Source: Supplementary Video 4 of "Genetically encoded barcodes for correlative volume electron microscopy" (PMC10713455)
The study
The authors build EMcapsulins, self-assembling protein nanospheres that bind heavy metals and serve as genetic labels for electron microscopy. Some are also fluorescent and carry an intrabody that directs them to a tagged protein in living cells.

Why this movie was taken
It is the no-EMcapsulin control for live imaging of targeted EMcapsulins. A prophase-arrested mouse oocyte (FVB/N, about 75 µm across, centred nucleus) was injected with mCherry-Myo5b mRNA only and imaged by Airyscan after about 3 h of expression. Panels, left to right: green channel, mCherry-Myo5b (magenta; the paper uses it to mark cargo vesicles), merge. The left panel is labelled eUnaG-1M-QtEnc-αmCherry, but by the caption that mRNA was not injected; green settings are the same as in the other videos. Printed clock 0.0 to 10.0 min, 44 frames (about 14 s apart, if evenly spaced). No scale bar is visible in the frames seen.

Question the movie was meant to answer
Without EMcapsulins, what signal appears in each channel, and how do Myo5b-positive vesicles look and move over time?

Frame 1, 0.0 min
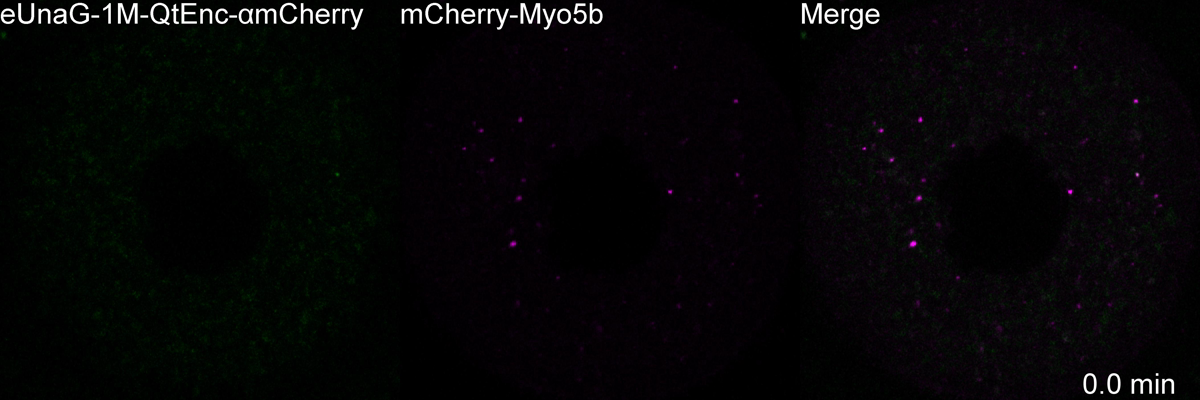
The system is a mouse oocyte arrested in meiotic prophase, its large nucleus intact and centred in a cytoplasm rich in membrane and fine actin. In earlier oocyte work, Myo5b binds Rab11a-positive vesicles, which also carry actin nucleators; the vesicles organise the actin network and travel along it, largely toward the plasma membrane. The related stirring of the cytoplasm helps keep the nucleus central. With only mCherry-Myo5b expressed, this control asks how these vesicles look and move without a protein nanosphere attached, and how much green signal the cell produces by itself.

At the start, Myo5b is concentrated on a few dozen discrete puncta over a very weak cytoplasmic haze, as expected if much of the visible motor is bound to vesicles. They lie from the nuclear edge out toward the periphery and differ in brightness, probably through motor load, clustering or focal depth. The nucleus excludes the motor.

The green channel shows a faint cytoplasmic grain, also absent from the nucleus, probably autofluorescence from flavins and other metabolites plus detector noise. One green spot coincides with a modest mCherry spot, while the brightest Myo5b puncta have no green partner, so an autofluorescent granule is likelier than bleed-through. Movement cannot be judged yet.

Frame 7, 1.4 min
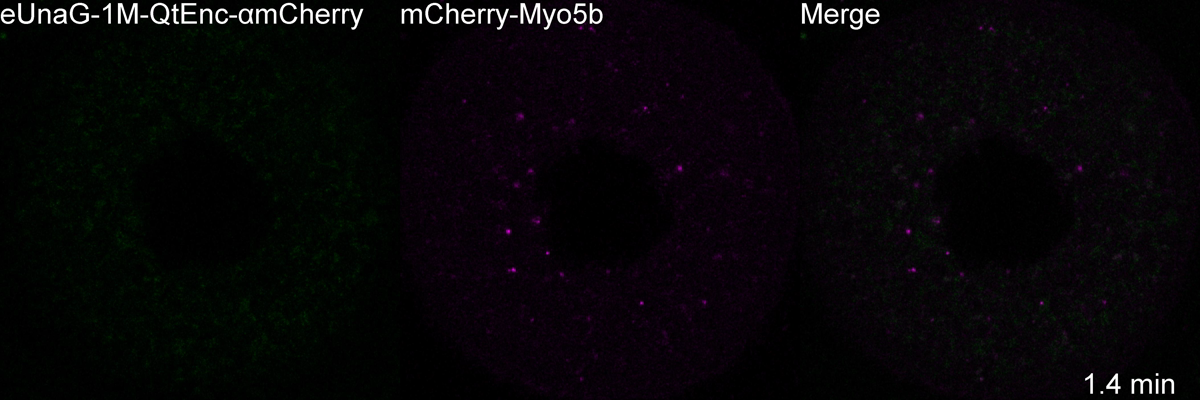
The oocyte holds about half of its brighter Myo5b carriers within 1.5 µm of their places from one 14-second time point to the next, so turnover is fast but incomplete. Beside the nucleus, two bright carriers can be followed from 0.0 to 0.9 min while shifting only about 2 µm, and on the opposite nuclear edge another slides roughly 4-5 µm along the envelope by 1.4 min, about 0.05 µm/s. A pair near the first two shifts outward together by about 2 µm at 0.5 min. These slow, mixed motions look more like pausing in the actin mesh or drift than steady motor runs.

Between 0.9 and 1.4 min the brightest carriers dim or go, and none as bright remains. The cytoplasmic haze falls only slightly, so passage out of the thin optical section, perhaps with some actin-based travel, explains this better than bleaching. Dimmer vesicles are replaced too often to follow, and no net outward flow can be shown. The nucleus stays central while its outline shifts subtly, perhaps from cytoplasmic stirring.

The stronger Myo5b haze at 1.4 min is display rescaling, since the merge shows no matching rise.

The green granule reappears at nearly the same place until 0.9 min, then is lost. Its stability fits an autofluorescent body better than Myo5b cargo. The remaining green grain is unchanged.

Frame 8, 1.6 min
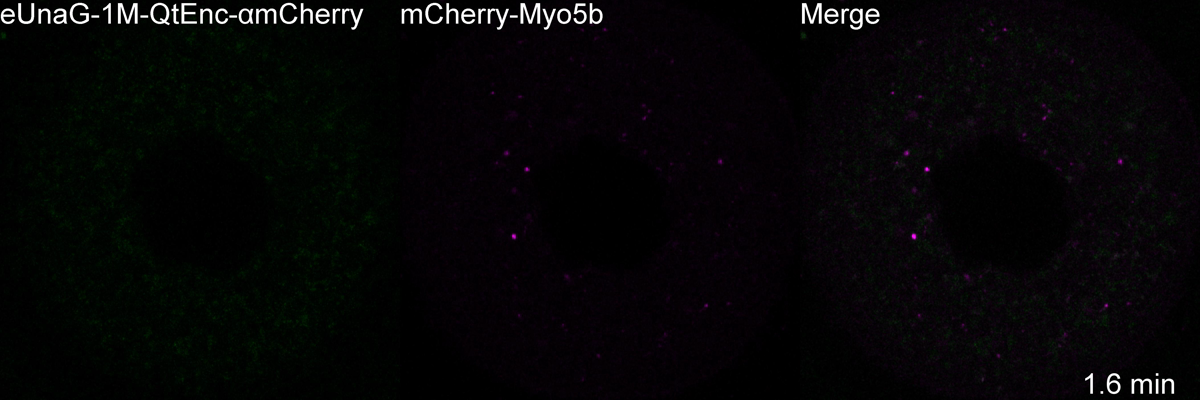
The vesicle population keeps turning over within a single 14-second step, but a few Myo5b carriers stay put. Beside the nucleus, one bright punctum reappears about 1 µm from a similar one, and another lies almost where a dimmer one sat. They are probably the same structures, tethered or pausing in the actin mesh, their brightness changing with focal depth. Most neighbours, including a close pair and spots at the nuclear edge, are gone.

On the opposite side, a punctum near the nucleus is replaced by one about 8 µm farther out. If it is the same vesicle, it travelled at roughly 0.5 µm/s, plausible for myosin V, but a different vesicle entering the section is equally possible. Above the nucleus, one main spot gives way to three, through cluster separation or new arrivals.

The Myo5b haze weakens abruptly without a matching fall in the merge, supporting display rescaling. The green grain is unchanged, and the bright Myo5b puncta have no clear green partner.

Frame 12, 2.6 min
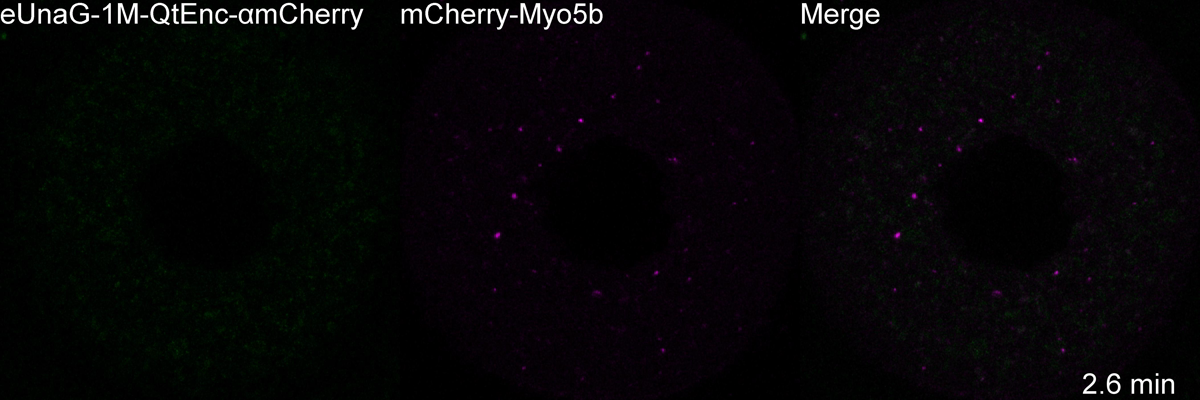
The Myo5b vesicles show two tempos: most turn over between time points, while a few near the nucleus stay traceable and alternate pauses with short shifts. Beside the nucleus, one bright punctum, dimming briefly at 1.9 min, creeps only about 1-2 µm from 1.6 to 2.3 min, then appears nearly 4 µm away by 2.6 min. A neighbour below becomes two puncta about 2 µm apart, is not seen as a bright spot at 2.1 min, and returns. If identities hold, these are pausing carriers rather than permanently tethered ones, perhaps switching between actin-driven runs and entanglement in the mesh; cytoplasmic stirring could also move them.

By 2.6 min several puncta form a loose chain from the periphery past the nucleus. They could share an actin path, but actin is unlabelled and one alignment may be chance. No net outward flow is evident.

A green spot with a dim mCherry partner holds its place from 1.9 to 2.3 min, within about 2-3 µm of the one lost at 0.9 min. It is probably the same granule returning to focus, so it is nearly immobile while Myo5b vesicles around it are replaced, as an autofluorescent body would be.

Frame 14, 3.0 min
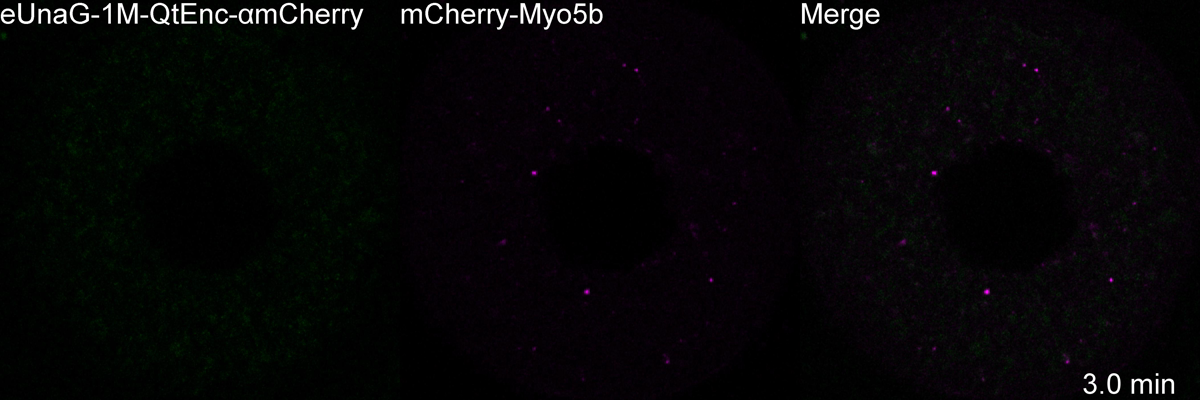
The oocyte keeps about half of its brighter Myo5b carriers near their places at each step and replaces the rest, and several can be followed for the whole interval. Two spots toward the periphery, on opposite sides of the nucleus, shift only about 0.5-2 µm, so lingering is not confined to the nuclear edge. The loose chain at 2.6 min has largely gone by 2.8 min, with one outer member still in place, which gives no support to a stable shared actin track.

Beside the nucleus, one bright carrier creeps about 1-2 µm and then dims, probably by leaving focus. Its neighbour may have run about 5 µm along the nuclear side by 2.8 min, near 0.4 µm/s, then almost stopped; a new vesicle entering the section is the alternative. On the other side of the nucleus, an elongated, faint patch becomes a compact bright spot while drifting about 2 µm, through refocusing or cluster tightening.

The green grain stays unchanged, with no clear partner for the bright Myo5b puncta.

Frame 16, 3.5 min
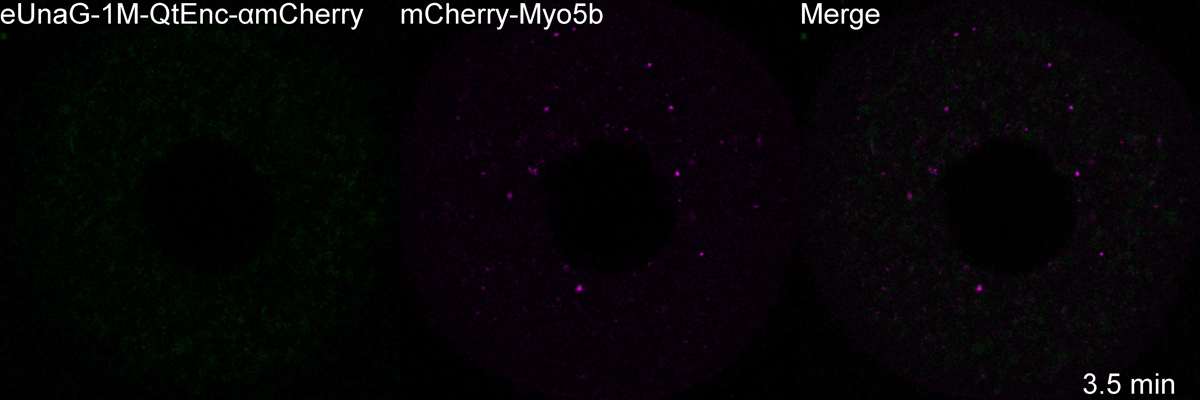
The Myo5b carriers keep alternating pauses with abrupt changes, clearest beside the nucleus. One bright carrier holds its place until 3.3 min, then by 3.5 min only a small cluster of dimmer puncta remains there, while a compact punctum appears about 6 µm farther out. It may have run outward at about 0.45 µm/s, with other vesicles now occupying its site. Equally, it may have broken into smaller vesicles or tilted out of focus, and the outer punctum may be unrelated.

On the opposite nuclear edge, a faint punctum brightens almost in place next to a fading diffuse patch, through refocusing or vesicle clustering. The brightest carrier below the nucleus creeps only about 1.5 µm, and one above it hardly moves, while a more peripheral one drifts about 2-3 µm. Most small puncta are replaced, with no net outward flow evident.

The denser Myo5b haze is again absent from the merge, so display rescaling is likely. The green grain is unchanged, with no clear partner for the bright carriers.

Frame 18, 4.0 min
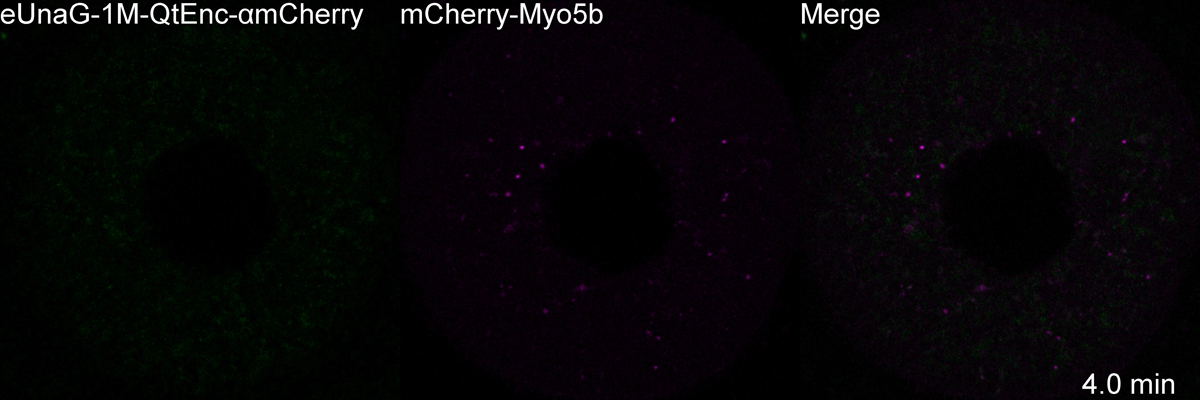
The small Myo5b cluster beside the nucleus is coming apart, which suggests that several carriers had gathered there. By 3.7 min it resolves into two compact puncta about 2.5 µm apart, and by 4.0 min they are about 5 µm apart. The inner one stays at the nuclear edge while the outer one moves away, probably by separate actin-based motion. The peripheral neighbour suspected of running outward from this site now shifts about 1.5 µm and returns, as a vesicle jostled in the actin mesh might.

Other carriers mix short moves with focal changes. One spot above the nucleus drifts about 2 µm inward, blurring and then sharpening; another, beside the lower nuclear edge, steps about 2 µm outward and then nearly halts. The brightest carrier below the nucleus dims and spreads in place by 4.0 min, so defocus is likelier than departure. The bright spot on the opposite nuclear edge is gone by 3.7 min.

Mixed directions again give no net outward flow. The green grain is unchanged, without clear partners for the Myo5b carriers.

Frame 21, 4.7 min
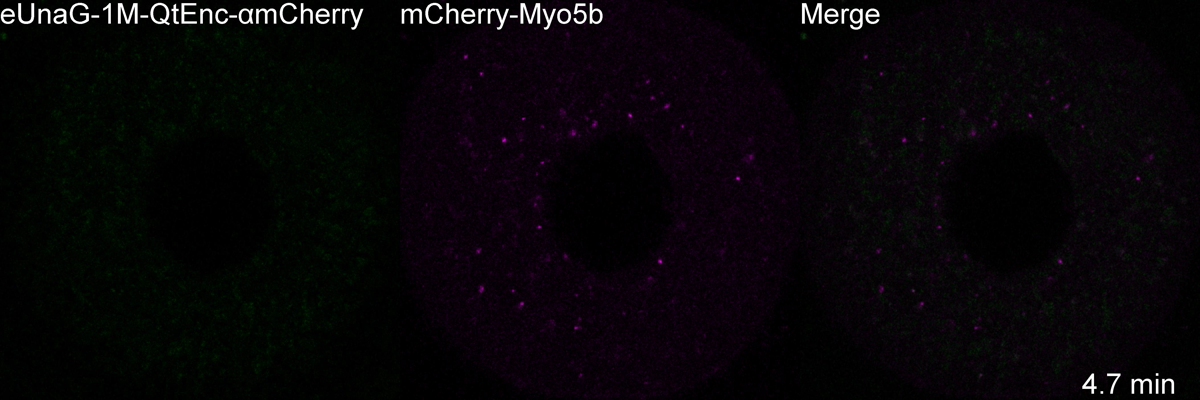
The oocyte may be moving neighbouring Myo5b carriers together, at least locally. Above the nucleus, two puncta traceable since 4.0 min barely move until 4.2 min, then shift outward with a diffuse patch at the nuclear edge, covering about 2-4.5 µm by 4.7 min. The fastest reaches roughly 0.2 µm/s. Parallel motor-driven travel or cytoplasmic streaming carrying them passively could explain this; carriers elsewhere show no matching shift, so there is still no cell-wide outward flow.

Depth changes are clear beside the nucleus: a faint patch becomes a bright body at 4.2 min and blurs again by 4.4 min, all within about 2 µm, as a vesicle cluster crossing the focal plane would. Of the two separated carriers, the outer one jitters about 1 µm until 4.4 min and is then lost; the inner disappears by 4.2 min, though a dim spot at its site at 4.7 min could be its return. A punctum at the lower nuclear edge sharpens nearly in place.

The green grain shows no clear partners for the bright carriers.

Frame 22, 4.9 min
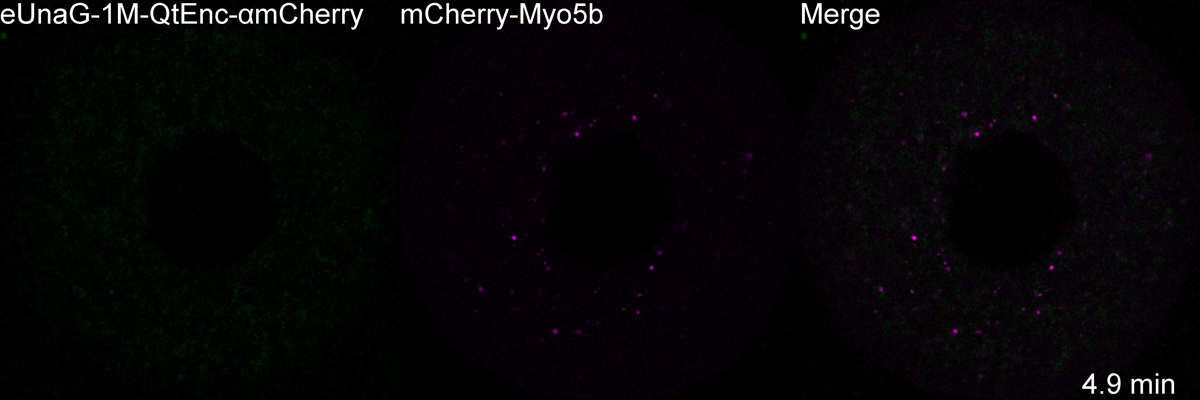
The oocyte brings several bright Myo5b carriers into focus within this step, where none was as bright at 4.7 min, while the local outward shift seen above the nucleus stops. One carrier of that group moves less than about 1 µm and nearly doubles in brightness, and a faint punctum at the upper nuclear edge becomes one of the brightest almost in place, so depth changes now dominate and the parallel motion was at most a brief episode.

Beside the nucleus, a bright carrier appears about 5 µm outward from one that has dimmed or left the nuclear edge. A run at roughly 0.4 µm/s is possible, but a faint spot still close to the old site favours a different vesicle entering focus. Just below, where there was a diffuse patch, a short string of small puncta lines the nuclear edge, probably clustered vesicles coming into focus.

Two outer carriers hold within about 0.5 µm, and a third dims in place, suggesting pausing plus small depth changes.

The weaker Myo5b haze again has no match in the merge. The new bright carrier has no clear green partner.

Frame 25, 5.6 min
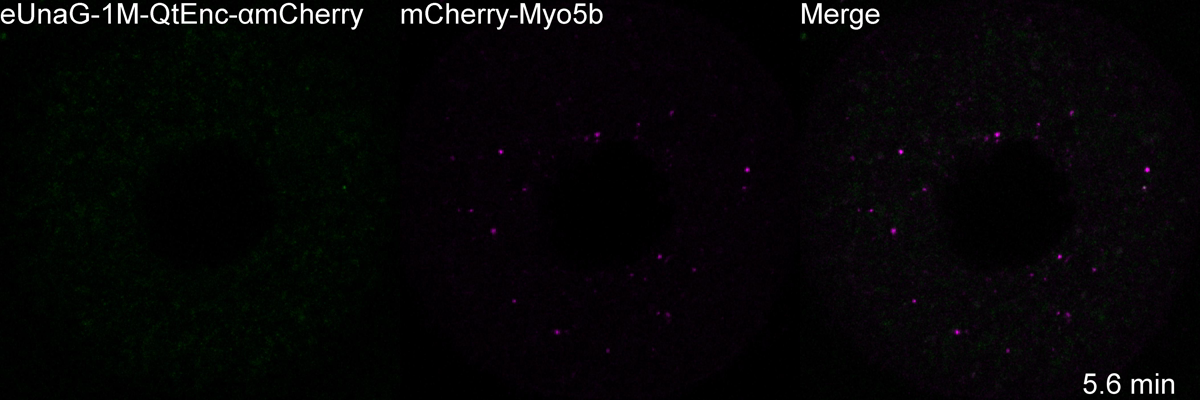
The oocyte's Myo5b carriers divide between short-lived appearances and structures that linger while changing focus. At the upper nuclear edge, two neighbouring puncta stay within about 2 µm through 5.4 min; one then dims while the other remains bright. The carrier below the nucleus fades at 5.1 min and returns by 5.4 min within about 1 µm, which supports the earlier defocus reading. Toward the periphery, a diffuse patch becomes a compact bright carrier while drifting about 3 µm, through refocusing or cluster tightening.

The bright carrier beside the nucleus probably follows the same course in reverse and back: it blurs into a diffuse patch at 5.1 and 5.4 min that lies a little farther out each time, then sharpens at 5.6 min about 4 µm from where it began. That is roughly 0.1 µm/s, slow creep or drift through the focal plane rather than a motor run.

At 5.6 min a green spot with a dim mCherry partner is seen within about 1 µm of the site it held at 1.9-2.3 min, so the old granule has probably come back into focus. The brightened peripheral carrier a few micrometres away has no green partner. That again favours an autofluorescent granule over bleed-through.

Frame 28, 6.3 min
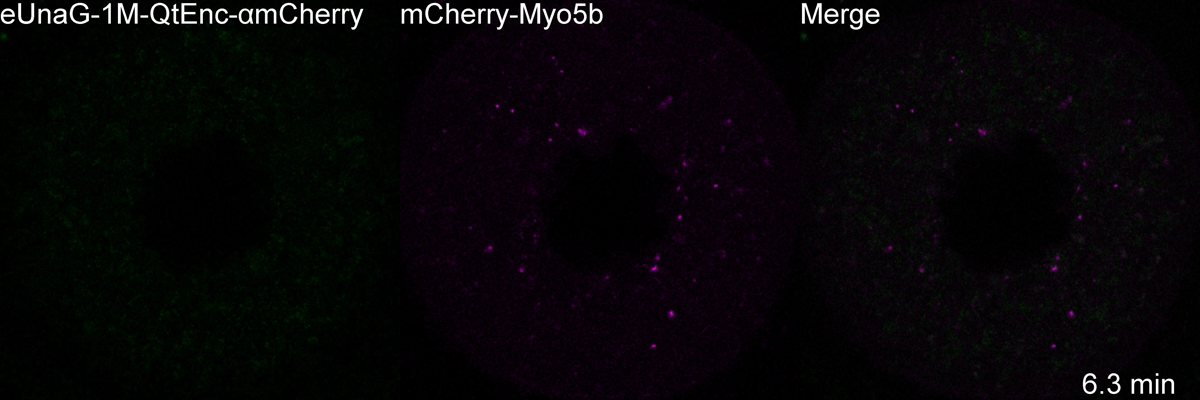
The oocyte's Myo5b carriers repeatedly gather and loosen beside the nucleus. At the upper edge, a loose group tightens into one elongated body by 6.1-6.3 min, shifting about 3 µm before slowing. At the lower edge, separate puncta form a string of about four by 6.1 min, then two brighter bodies, through clustering or refocusing. Another row appears along the nuclear side at 6.3 min. Stronger display scaling accentuates it, but its brighter members also show in the merge, so some carriers probably entered focus.

One outer carrier creeps about 3 µm, largely around the nucleus, at under 0.1 µm/s before dimming, more like drift than a motor run. Net outward flow is still not evident.

The nuclear outline becomes lobed at its upper edge; in other oocyte work, vesicle-driven actin agitates the envelope.

Between 5.6 and 5.8 min the green spot stays put while its bright neighbour shifts about 1.5 µm, so the two are probably separate structures.

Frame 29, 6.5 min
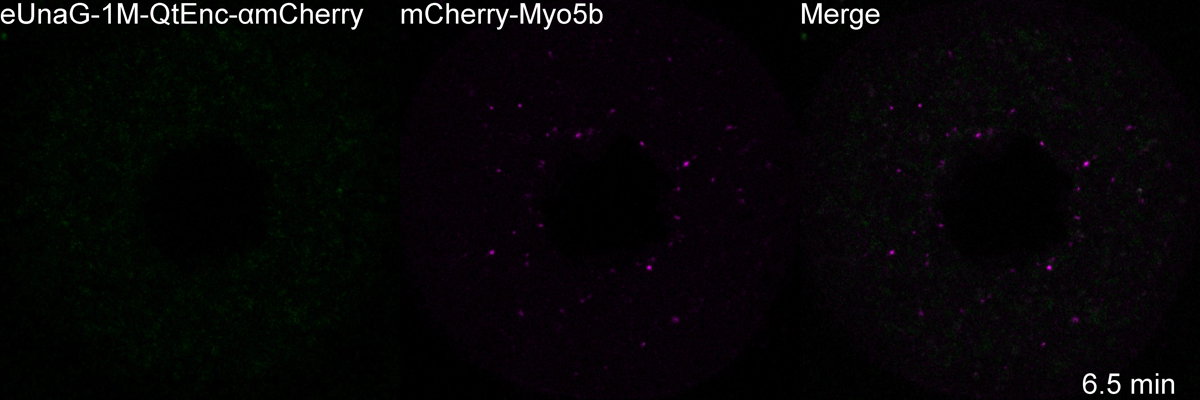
The oocyte retains much of the perinuclear Myo5b population over this step, so its carriers can pause together for at least about 14 s. Along the nuclear side, at least three members of the row reappear within about 0.5 µm, though another is lost. This supports the row as real carriers rather than a display effect, and suggests retention in the actin mesh rather than active runs. Its outermost member brightens in place, through refocusing or vesicle clustering.

The brighter of the two bodies at the lower nuclear edge shifts by about 1 µm while its neighbour fades, suggesting a tilting cluster or local drift. The elongated body at the upper edge becomes a compact spot with a diffuse neighbour, as a loosening or tilting cluster would. Elsewhere, two outer puncta separate from about 3 to 5.5 µm, while new spots appear at the nuclear edge.

The nuclear lobe persists and its adjacent notch stays about 2.5 µm deep, supporting genuine envelope deformation. The bright carriers still lack clear green partners.

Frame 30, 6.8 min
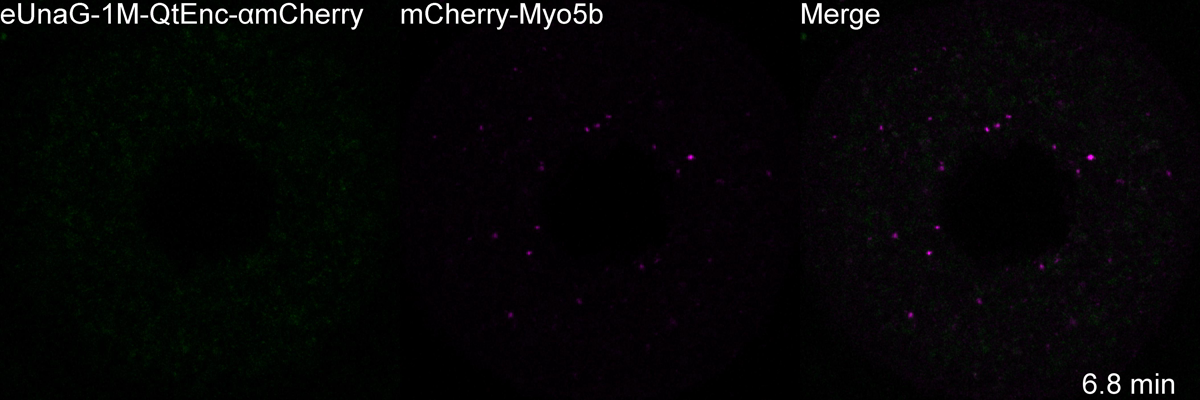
The oocyte releases or moves out of focus most of the perinuclear row of Myo5b carriers that held together at 6.5 min, so that retention was brief. At least two or three members along the nuclear side are missing from the merge too, so display scaling alone is unlikely to explain the loss. The bright outermost carrier persists, shifting about 1.5 µm outward, while a faint neighbour brightens almost in place.

At the upper nuclear edge, the compact body and its diffuse neighbour give way to three puncta in a line. This suggests that a cluster resolved into separate vesicles while drifting about 2 µm, although new arrivals remain possible. The brightest lower-edge body dims and moves about 1.5 µm.

On the opposite side, a close pair and two nuclear-edge carriers stay within about 1 µm, one brightening, so pausing is local rather than synchronised across the cell. The nuclear lobe and its notch, still close to 3 µm deep, persist, so the envelope holds this deformed shape for tens of seconds rather than flickering. The brightest carrier has no clear green partner.

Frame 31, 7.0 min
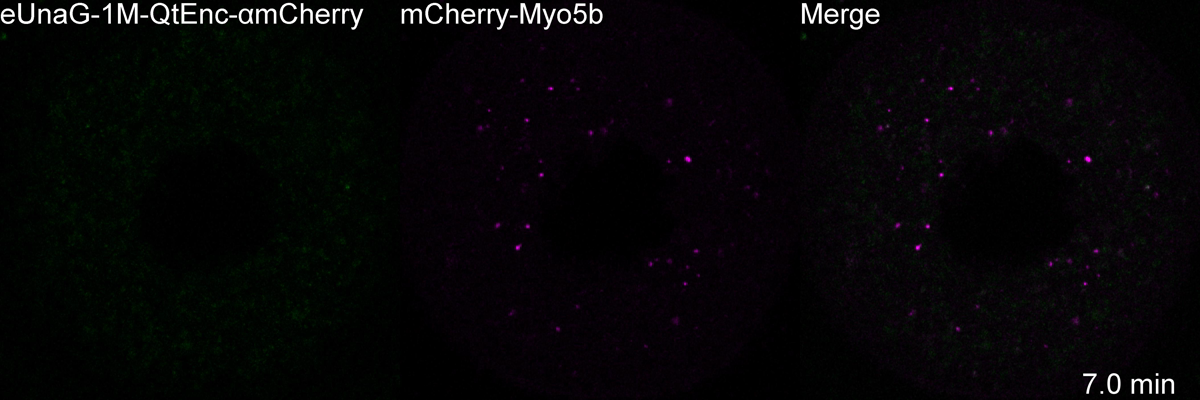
The oocyte now moves several neighbouring Myo5b carriers together, but in different directions around the nucleus. On one side, two carriers near the nuclear edge shift about 2 µm outward, while a more peripheral neighbour moves a similar distance mostly around the nucleus. At the upper edge, the row of three keeps its order while shifting about 1-2 µm nucleus-ward; its two outer members blur, suggesting a tilt out of focus. Local streaming or movement of a shared actin mesh would explain these shifts, which give no net outward flow.

The bright outermost carrier moves less than 1 µm. Beyond the lower edge, four or so small puncta appear and also show in the merge, so vesicles probably entered focus or dispersed from a cluster.

The nuclear lobe persists and its notch is about 3 µm deep, so the envelope stays indented while the carriers beside it shift. A green spot overlaps only a dim peripheral mCherry spot, again favouring autofluorescence over bleed-through.

